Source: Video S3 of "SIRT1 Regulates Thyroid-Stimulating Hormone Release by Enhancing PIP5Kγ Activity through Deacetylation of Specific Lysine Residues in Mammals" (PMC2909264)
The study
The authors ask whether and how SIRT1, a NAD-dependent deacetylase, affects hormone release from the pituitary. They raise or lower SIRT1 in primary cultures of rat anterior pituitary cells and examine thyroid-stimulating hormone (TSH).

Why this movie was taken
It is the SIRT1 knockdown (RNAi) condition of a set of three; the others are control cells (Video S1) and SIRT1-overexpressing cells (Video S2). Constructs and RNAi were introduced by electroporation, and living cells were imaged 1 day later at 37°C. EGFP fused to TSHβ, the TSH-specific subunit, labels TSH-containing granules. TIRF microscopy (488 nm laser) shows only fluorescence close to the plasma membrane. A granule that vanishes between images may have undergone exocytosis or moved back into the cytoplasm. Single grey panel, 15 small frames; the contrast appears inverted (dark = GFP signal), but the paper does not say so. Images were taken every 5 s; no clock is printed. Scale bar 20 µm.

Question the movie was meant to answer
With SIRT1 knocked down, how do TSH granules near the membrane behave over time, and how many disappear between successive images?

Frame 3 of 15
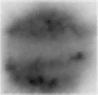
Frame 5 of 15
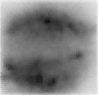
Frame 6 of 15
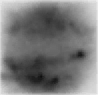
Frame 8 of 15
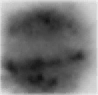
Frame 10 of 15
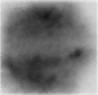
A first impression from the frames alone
A faint TSHβ-EGFP-containing lobe appears outside the original footprint and persists. Frames: this area is pale in frames 1-3. In frame 4 a weak tongue of signal extends outward from the margin beside the larger cluster. It stays as a diffuse area through frames 5-12 and is a distinct dim lobe outside the dense corner in frames 13-15. The notes do not mention it. It appears in the same 5 s in which one of the larger cluster's two foci loses its separate peak. Established: freely diffusing released cargo should clear the area in far less than 5 s, so signal lasting about 55 s needs a membrane-bounded or surface-bound source. Inference: it could be a bleb or lamella filled with dim cytoplasm or small granules, released hormone stuck to the membrane or glass, or a neighbour's process coming into contact. If it is adherent cell edge, the cell is protruding here while the rest of this side draws in.

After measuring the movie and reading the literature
Faint tongue appears abruptly at cell edge
In one cell, within a single 5-second interval, a dim tongue of hormone-tagged fluorescence appears outside one edge and then slowly weakens; a small piece of cell edge or thin process moving into the lit zone is the likeliest cause, but nothing in the movie marks the cell membrane.

The first reader saw a faint lobe appear outside the cell's lower left margin in frame 4. This is one event in one cell, with nothing like it in the two other movies. No test available here shows whether there is membrane at that place, or whether the signal is inside or outside the cell.

The onset is real. Just outside the original margin the grey level drops from 166 in frame 3 to 109 in frame 4, and contrast with the rows above and below goes from none to -46. The corners change by 6 levels or less. It is the largest local darkening in any of the 14 intervals, and the strongest rim step after drift correction: -0.40 of the cell-background range, against -0.26 at the next site and about -0.1 at most in the control and overexpressing cells. The paper's own Figure 2C, which is sharper, shows a tongue at the panel's left edge at 15, 20 and 25 s but not at 10 s.

Persistence is weaker than claimed. A local contrast remains in all 12 later images, but it is slight in frames 7-10, when the whole cell darkens and blurs. A sector scan went against a special status for this site: it leads in frames 4-6, yet other parts of the rim gain more signal in frames 7-10 and 11-15. Its clear look at the end owes something to the dense corner drawing back.

One focus of the nearby cluster does lose its peak in the same interval, but its surroundings lose about 240 grey units while the tongue gains about 2,950. The budget is rough; it gives the link no support.

The likeliest cause, inferred at about 0.65, is ordinary: a thin process, bleb or lamella of the cell's edge, dimly filled with TSHβ-EGFP, extended or settled into the evanescent field. TIRF is very sensitive to height. The signal falls steadily away from the cell body in the visible part, and no advancing tip is resolved, so growth and settling both fit. A neighbour's process, stuck released hormone, or haze in the later frames are not excluded. The far end is not seen.

The paper prints these frames without marking the tongue, and the passages read do not discuss it. The nearest paper opened concerns granules seen by TIRF; six searches found no report of this exact case, but edge protrusions are commonplace. The finding says nothing about SIRT1. Its use is a caution: signal at a cell edge can come and fade without being a granule.

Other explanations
1. A neighbouring cell's process (0.13). For: the tongue reaches the crop edge. Against: brightness falls away from this cell in the visible part. Not excluded, since the far end is unseen. 
2. Released TSHβ-EGFP stuck to membrane or glass (0.07). For: brightest in the first three images, then weaker. Against: tongue-shaped and joined to the body; the lost focus gives up far less signal than the tongue gains, though 8-bit compressed values and possible EGFP brightening outside the granule make that rough. No surface test exists. 
3. Haze, focus or display change (0.13 for the onset; likely a large part of the signal in frames 7-10 and perhaps some of 11-15). Against for the onset: corners nearly steady. For later frames: whole-cell darkening and larger gains at other rim sites. 
4. Codec artefact (0.02 or less): the printed figure shows the tongue.

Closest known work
Nearest opened: PMC2597054 (passages), TIRF of dense-core granules. Same: method; it states that TIRF is extremely sensitive to vertical movement, and separates fusion (fast transient brightening) from movement (gradual change). Differs: granules, not a cell-edge tongue. Left as new: one example of a dim hormone-marker tongue appearing at a pituitary cell edge. 
PMC3616121 (not opened, abstract opening): lamellipodia, filopodia and blebs in general; same kind of structure, other cells, no hormone. 
PMC6162341 (not opened): PIP5K, PIP2 and actin at the granule-secretion site of cytotoxic lymphocytes; a lead only. 
The six searches returned no report of this exact case; they match titles and abstracts only.

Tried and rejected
Corner haze as cause of the onset: rejected. Drift: rejected, the step survives registration (-0.40). Compression: rejected by Fig. 2C. Transfer of cargo from the lost focus: not supported by the rough budget. Site-specific persistence by sector scan: failed, other rim sites gain more in frames 7-10 and 11-15, before and after registration. Tip advance to show growth: not resolved. The scan also picks up changes visible by eye, such as the brief spot in Video S2 frame 14, so a blank rim there is informative, within the part of the rim inside the crop.

